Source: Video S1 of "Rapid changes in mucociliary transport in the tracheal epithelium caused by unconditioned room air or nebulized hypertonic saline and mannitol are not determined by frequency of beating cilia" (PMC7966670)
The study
The authors open lamb tracheas lengthwise, mount them flat in a bath with the epithelium facing up and warm oxygenated solution beneath, and pass air over the surface at 25 L/min. They film the surface and test how air condition and nebulized hypertonic saline or mannitol affect mucociliary transport.

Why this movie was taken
It is the room-air experiment. Airflow enters from the left. Air at 38 °C and 100% relative humidity is switched to room air (22 °C, 50% humidity) at about 4–12 s and 29–34 s, and back after each. Left: unstained reflected-light video of the epithelium; natural particles on the mucus are tracked for mucus transport velocity (MTV), and background flicker comes from beating cilia. Right: plot of cilia beat frequency (CBF, blue, Hz) and MTV (orange, mm/min), grey bands marking room air, with a white line as time cursor (0–50 s). Recorded at 60 frames per second; scale bar 100 µm.

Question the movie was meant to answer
Does switching to room air and back affect particle movement and ciliary beating, and on what time scale?

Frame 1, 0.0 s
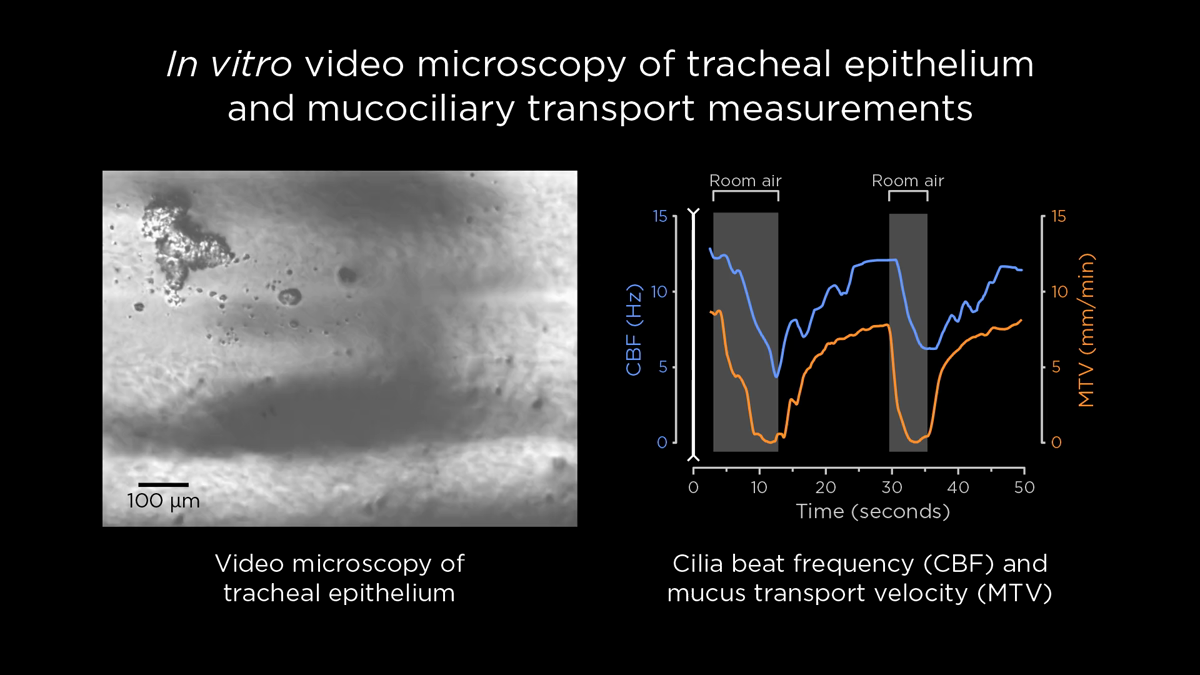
The lamb trachea clears itself with a carpet of multiciliated cells, whose cilia (about 6-7 µm long in mammals) beat in a thin watery periciliary layer and push the mucus above with their tips. Goblet cells and submucosal glands supply mucins, while ion and water transport keeps the layers hydrated. Dynein motors burning ATP drive each stroke, so beating depends on temperature, and transport also needs mucus wet enough to slide yet cohesive enough to be carried.

Here warm solution bathes the underside, but the airway face meets the moving air directly. Room air can both cool that face and evaporate its water, so the experiment asks how quickly cilia and mucus respond, and whether they recover.

At this moment the epithelium is in its warm, humid baseline, before the first switch. A granular clump over 100 µm across, probably aggregated mucus and cell debris, and many scattered smaller particles lie on the mucus as natural tracers. Individual cilia are not resolved, and one still frame cannot show motion. The earliest plotted values, about 12-13 Hz and 8.5 mm/min, indicate active clearance: roughly 140 µm/s, or some 11 µm of mucus travel per beat.

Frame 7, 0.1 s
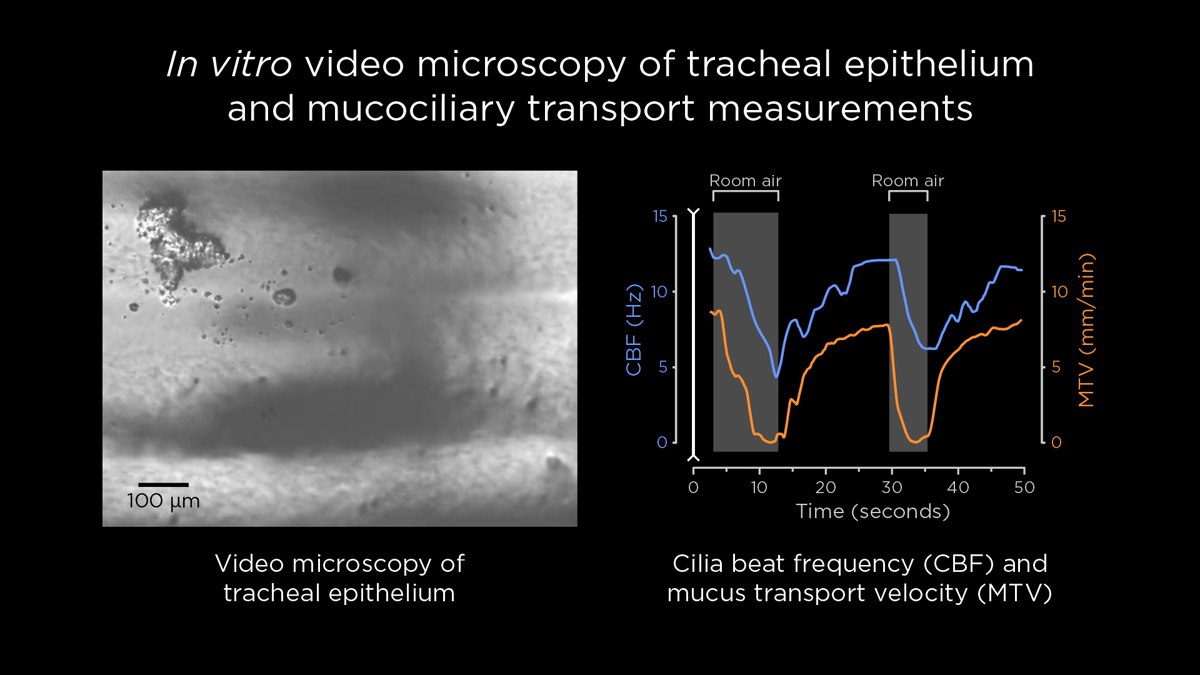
The cilia are carrying the mucus as one coherent sheet, toward the air inlet and against the airflow. The big clump, the ring-shaped particle and its dark neighbour all shift about 13 µm in the same direction and keep their spacing, while small dark spots in the shaded epithelium stay put, so this is not the tissue drifting. Moving upstream also argues against the air pushing the particles, leaving ciliary work as the likely drive.

Thirteen micrometres in 0.1 s is about 130 µm/s, or 7.8 mm/min, a little below the first plotted values near 8.5. At 12-13 Hz only about one beat cycle fits in this interval, so each beat advances the mucus by some 10 µm, somewhat more than a cilium's length. Particles of very different sizes keep pace, probably because an elastic mucin gel links them and pools the strokes of many cells. Fine background texture changes, consistent with beating, but two frames cannot give its frequency.

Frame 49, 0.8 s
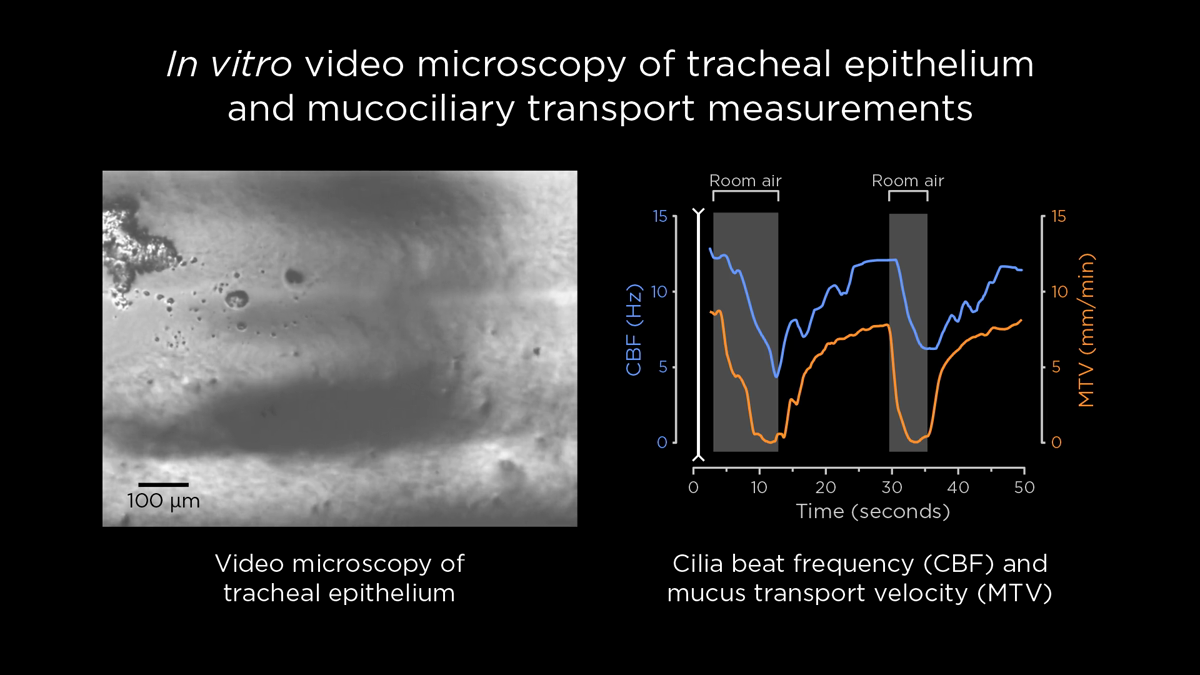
The ciliated epithelium is still in warm humid air and clearing at full, steady speed. The ring-shaped particle moves about 90 µm upstream in roughly 0.7 s, close to 127 µm/s or 7.6 mm/min, the same pace as over the shorter interval. The plotted transport trace has not begun yet; its first values, near 8.5, lie about 10% higher.

The clump, now partly carried out of view, and its much smaller neighbours travel the same distance with almost unchanged spacing, so the mucus shows little internal shear here. Small dark spots elsewhere stay put, probably marking the epithelium or material held to it, which confirms that the mucus slides over stationary tissue.

Faint parallel ripples come and go away from the large particles. They may be metachronal waves, in which neighbouring cilia beat slightly out of phase and so keep pushing between individual power strokes; moving ripples in the mucus surface, or fixed relief of the epithelium seen through the liquid, could look similar. These frames are too widely spaced to follow single beats.

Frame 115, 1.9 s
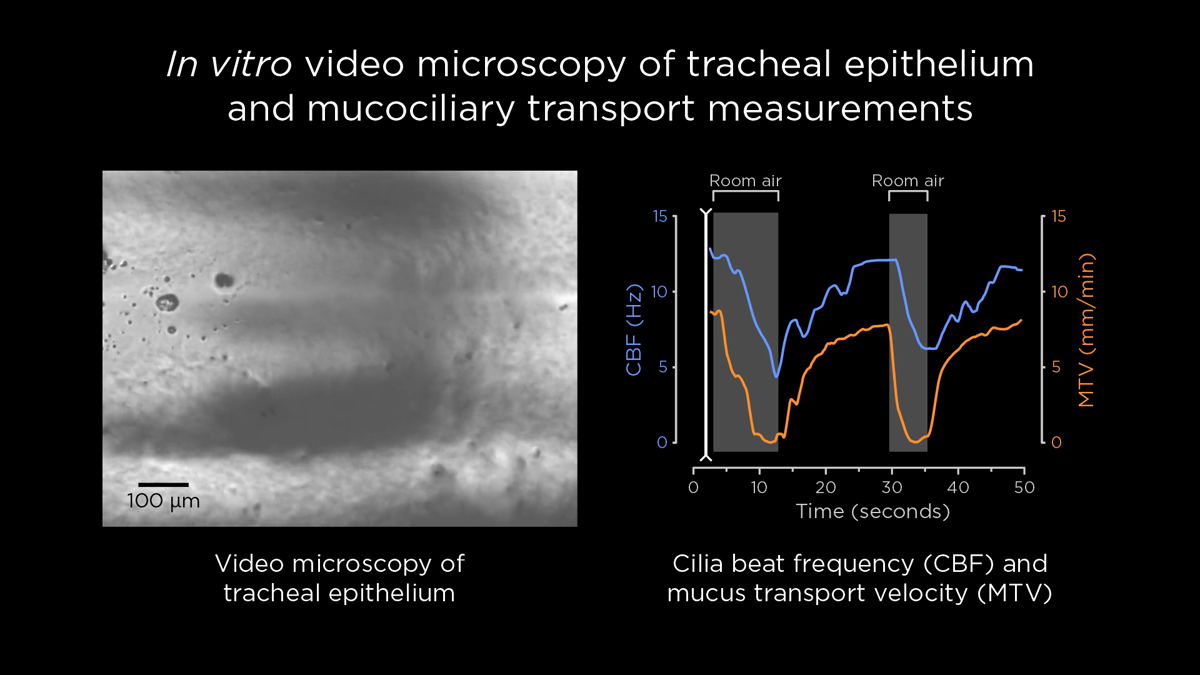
The cilia keep clearing mucus at their warm, humid baseline, with no slowing before the switch to room air. The ring-shaped particle travels about 140 µm toward the air inlet in 1.1 s, in even steps. That is about 130 µm/s, or 7.8 mm/min, matching the earlier estimates. At the 12-13 Hz where the plot begins, this takes about 14 beats, so the mucus still gains roughly 10 µm per beat.

The clump has been carried out of view, yet the ring, its dark neighbour and the smaller particles keep their spacing and speed. The clump was therefore not towing them; the sheet is probably driven by cilia all along its underside.

The dark shading's border changes while spots within it stay fixed, so the shading is probably partly a reflection off the moving mucus surface.

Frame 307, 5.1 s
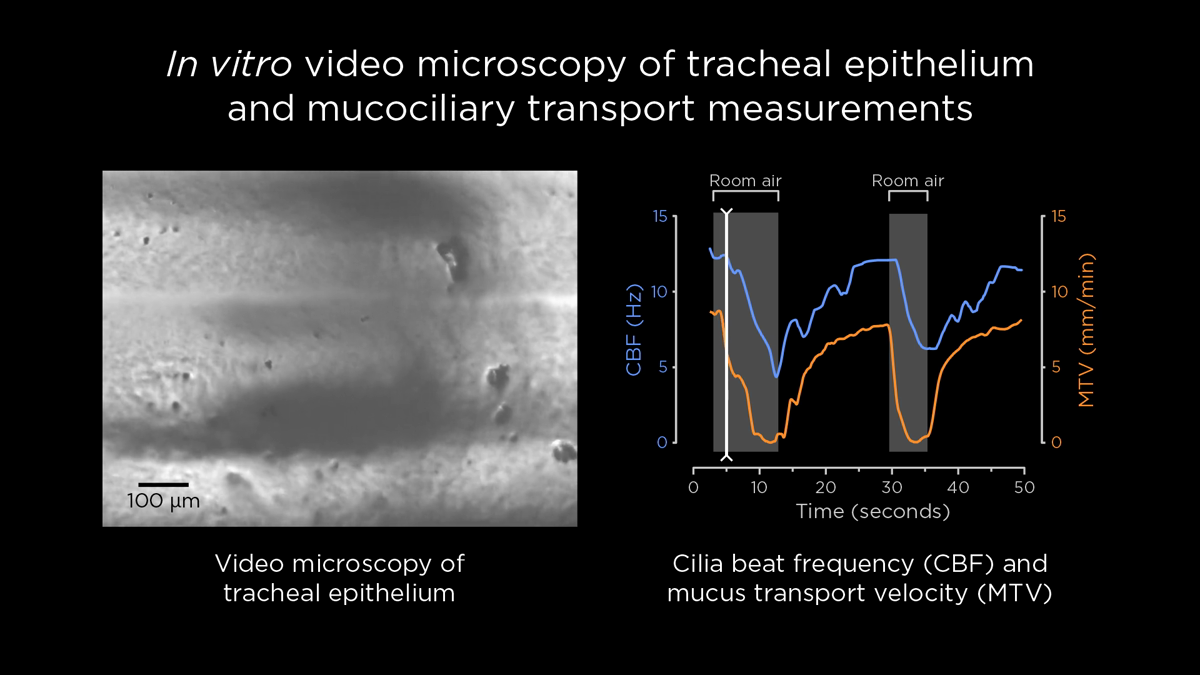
Room air has now reached the epithelium, and mucus transport is losing speed while the cilia still beat at almost their baseline frequency. The plotted band starts at 3 s, but the surface abruptly changes its reflectance only at about 5 s, so that is probably when the new air arrives here. The upper clump moves upstream at an unslowed 125-130 µm/s until about 4.9 s, then drops to about 100 µm/s (6 mm/min) at the cursor. CBF stays near 12 Hz, so each beat now carries the mucus about 8 µm instead of 10.

The sheet still moves against the airflow. Plotted MTV has fallen from 8.7 to about 6 mm/min, but its fall begins some 0.7 s before the particles slow.

Mucus slowing first suggests weaker coupling between cilia and mucus, probably because drying and cooling start at the air-facing surface and stiffen the mucus or thin the periciliary layer. Smaller strokes at unchanged frequency could do the same, and a longer averaging window for CBF could create some of the lag.

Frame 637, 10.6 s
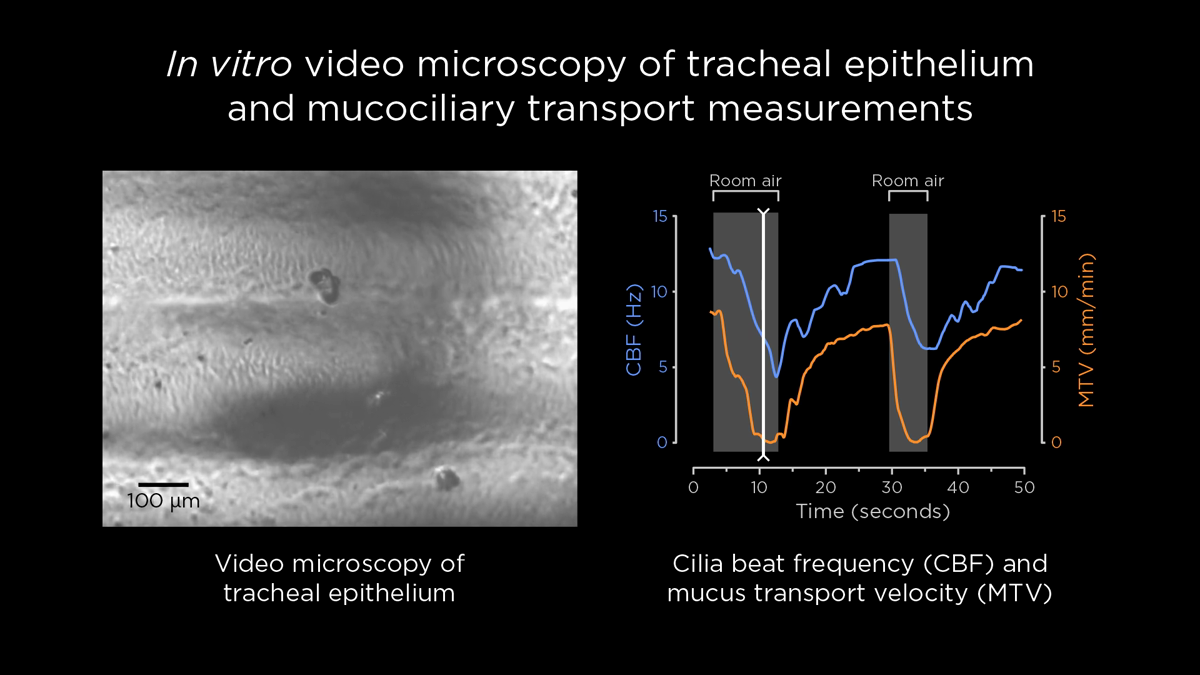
Room air has nearly stopped the mucus while the cilia keep beating more slowly. The upper and lower clumps slow from about 5 to near 4 mm/min by 6.2 s, hold that pace for 2 s, then halt at about 9 s. Their spacing widens by only about 20 µm in nearly 500, so the sheet stalls almost as a unit, still without being blown downstream.

CBF falls from 12 to about 8.4 Hz at the halt and 7 Hz at the cursor, probably because cooling slows dynein's ATP-driven cycle. That alone should leave over half the transport. Instead, advance per beat drops from about 8 µm to below 1 µm, strengthening the case that cilia-mucus coupling is failing. Evaporation probably concentrates the mucins and displaces mucus toward the epithelium, thinning the periciliary layer, as modelled for dry-air breathing (PMC10392678); shortened strokes could contribute.

Parallel ripples and a granular relief become clearer as the sheet stalls, and the ripples then stay frozen in place. Metachronal waves would travel, so these are probably surface relief showing through a thinner liquid layer, though drying wrinkles or a focus shift remain possible. Other patches keep flickering, direct evidence that cilia there still beat.

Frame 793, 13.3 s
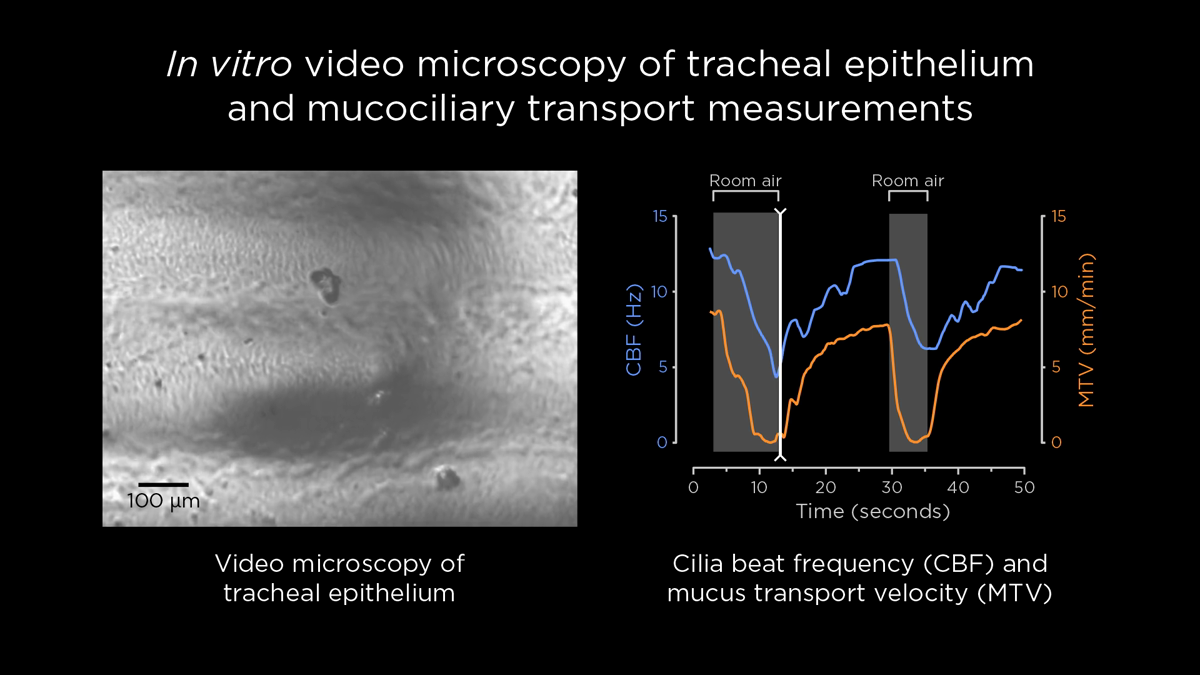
Cilia keep beating beneath mucus that no longer moves, and the plotted rhythm is the first thing to turn upward. The upper and lower clumps hold position throughout these 2.7 s, neither carried upstream nor blown back. At roughly 4.5-7 Hz, some 15 beats yield no measurable transport; at baseline they would have advanced the sheet about 150 µm. Beating is therefore almost fully uncoupled from transport.

Plotted CBF bottoms near 4.4 Hz around 12.6 s and is about 5 Hz at the cursor. The upturn starts slightly before the surface itself responds to humid air, whose first signs coincide with this moment, so timing error or smoothing in the plot is likely. Brightness flicker in most beating patches stays nearer 6 Hz, so the deepest dip may be local. A rise after so brief a low argues against lasting ciliary damage and fits rewarming of dynein, perhaps with relief from sticky mucus.

The ripples remain fixed in place and hardly flicker. They therefore do not show beating; the flickering patches elsewhere do. Cilia under the ripples may beat too shallowly to register, or may have stopped locally.

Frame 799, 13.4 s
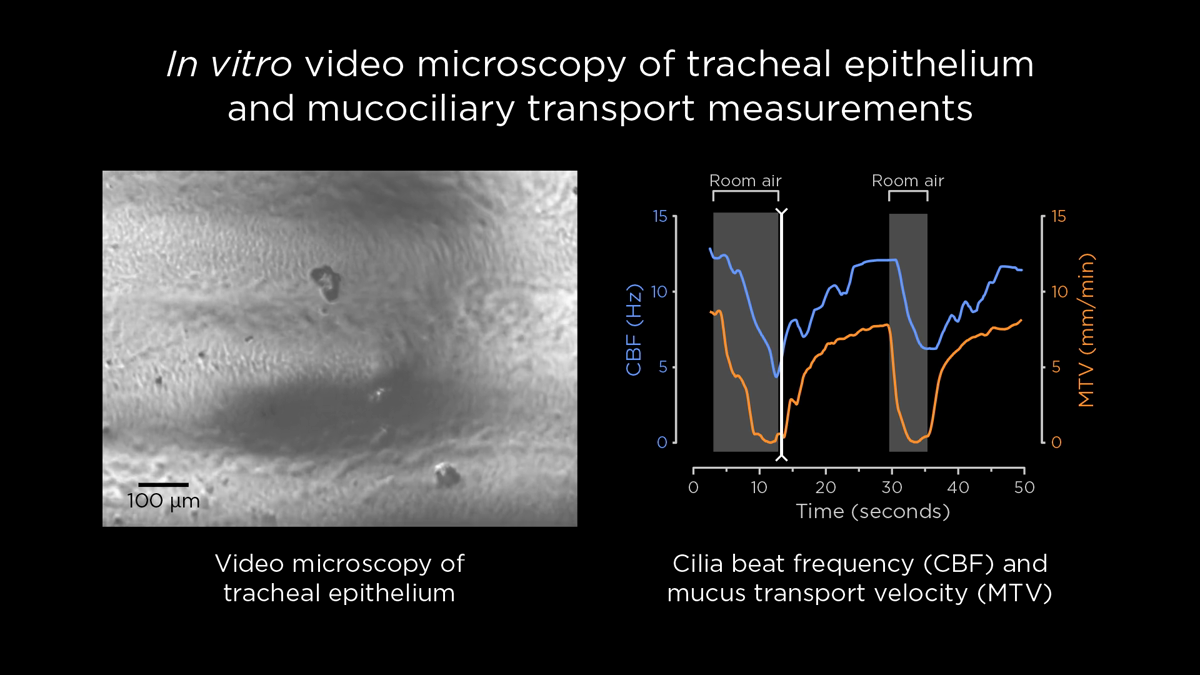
Warm, humid air is just reaching the epithelium, but the mucus stays stalled, so restoring the air does not restart transport at once. Within about 0.1 s the surface reflectance drops and both clumps shift about 5 µm sideways along with the tissue pattern, probably because the whole preparation responds to the change in air. Along the transport axis neither clump moves, whereas baseline clearance would have carried them some 13 µm. The plotted MTV, about 0.5 mm/min, predicts less than 1 µm, so a very slow creep cannot be excluded.

The cilia are plotted at about 5-6 Hz and rising, so this interval covers only about half a beat and cannot itself show their acceleration. Fine ripples, roughly 15 µm apart with crests across the transport axis, keep their positions in the tissue. In other sheep tracheas metachronal waves are longer, near 58 µm, and travel at about 400 µm/s (PMC8827335), so fixed ripples are more likely epithelial relief. The mucus probably still needs rewetting, and the periciliary layer refilling, before strokes grip and move it again; stroke amplitude may also still be reduced.

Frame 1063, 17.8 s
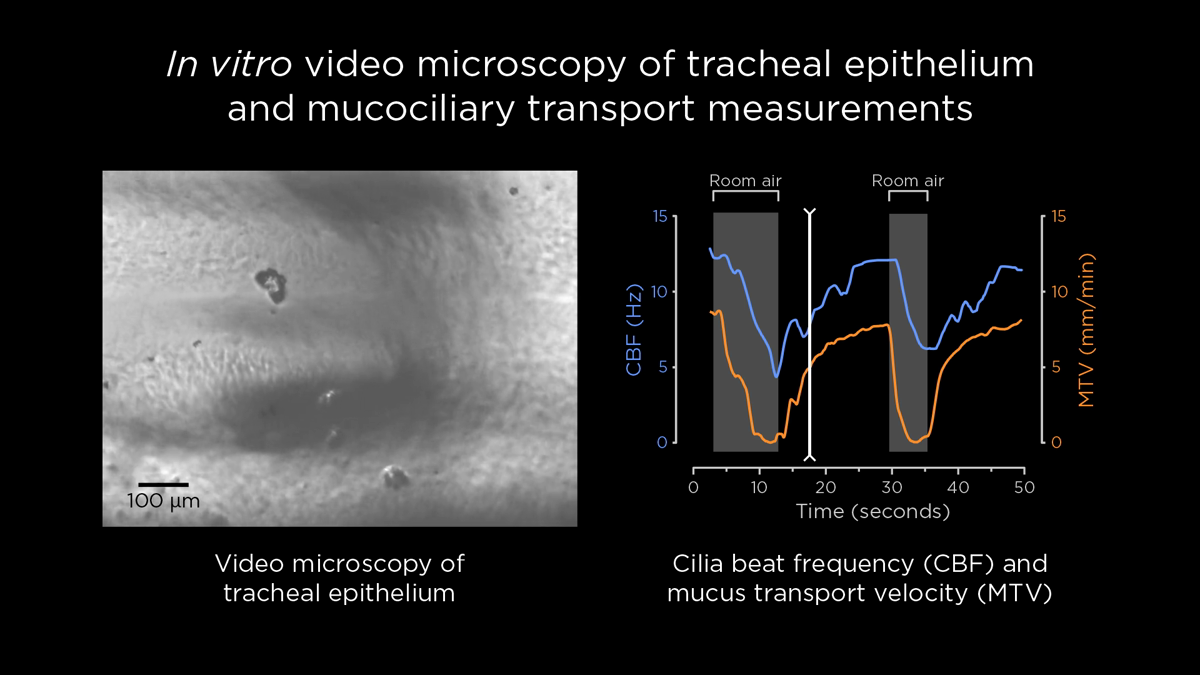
The cilia have regained their grip on the mucus, and the sheet is moving upstream again after a delay. The clumps creep only a few micrometres until the upper one starts abruptly at about 15.9 s and the lower one some 0.25 s later, ending 108-113 µm closer to the air inlet. Humid air reached the surface near 13.3 s, so the delay is 2.6-2.9 s. Spacing widens by only about 10 µm, so the stall did not break up the sheet, though release was not quite simultaneous.

Over the last 1.5 s they average about 65 µm/s (4 mm/min), reaching 75. Plotted MTV is already near 2.8 at 14.8 s, when every tracked particle is still, so exact lags from the plot need caution.

Plotted CBF reaches 8 Hz at 15 s, dips to 7 while the mucus starts moving, then returns to about 8. Cilia thus beat at 7-8 Hz for over a second without transport. Advance per beat is then already about 9 µm, near baseline, although frequency is only two-thirds recovered. Coupling has therefore returned faster than beat rate. Saturated warm air probably condenses on the cooled surface, while water drawn through the epithelium helps dilute the mucus and refill the periciliary layer; recovering stroke amplitude could also contribute.

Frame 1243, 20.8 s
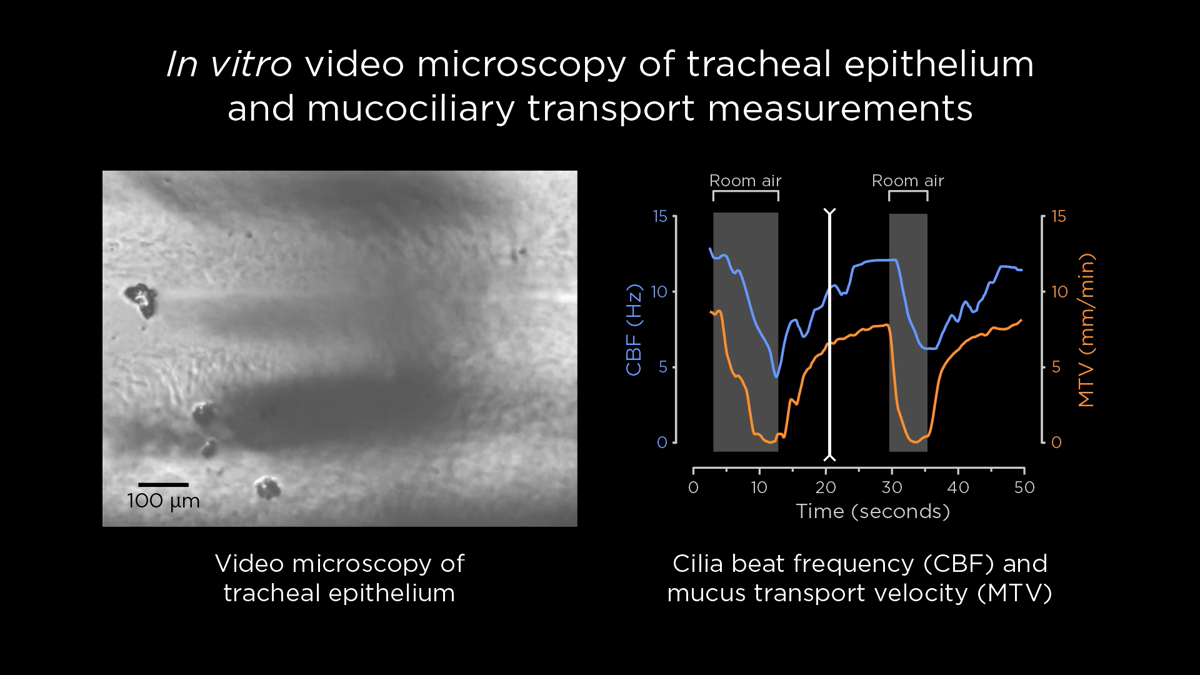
The cilia are speeding up in the warm, humid air and the mucus is accelerating with them, so most of the remaining transport deficit is now a deficit in beat rate. The upper and lower clumps travel about 260 µm upstream in 3 s with unchanged spacing, rising from roughly 75 to nearly 100 µm/s (4.5 to 6 mm/min). The plot, still slightly ahead of the particles, reads 6.5 mm/min.

CBF climbs from about 8 to 10 Hz, probably as rewarming speeds dynein's cycle. Advance per beat reaches about 10 µm, close to baseline, so the sheet and periciliary layer are probably rehydrated enough to couple almost normally. Frequency may recover more slowly because the tissue itself must rewarm.

Parallel ripples persist at the same places in the tissue while particles and mucus texture slide past, now faint beneath the moving layer. That weakens the drying-wrinkle explanation, since wrinkles in the sheet should be carried along. Because the ripples do not travel either, they are probably fixed relief of the epithelial surface rather than metachronal waves.

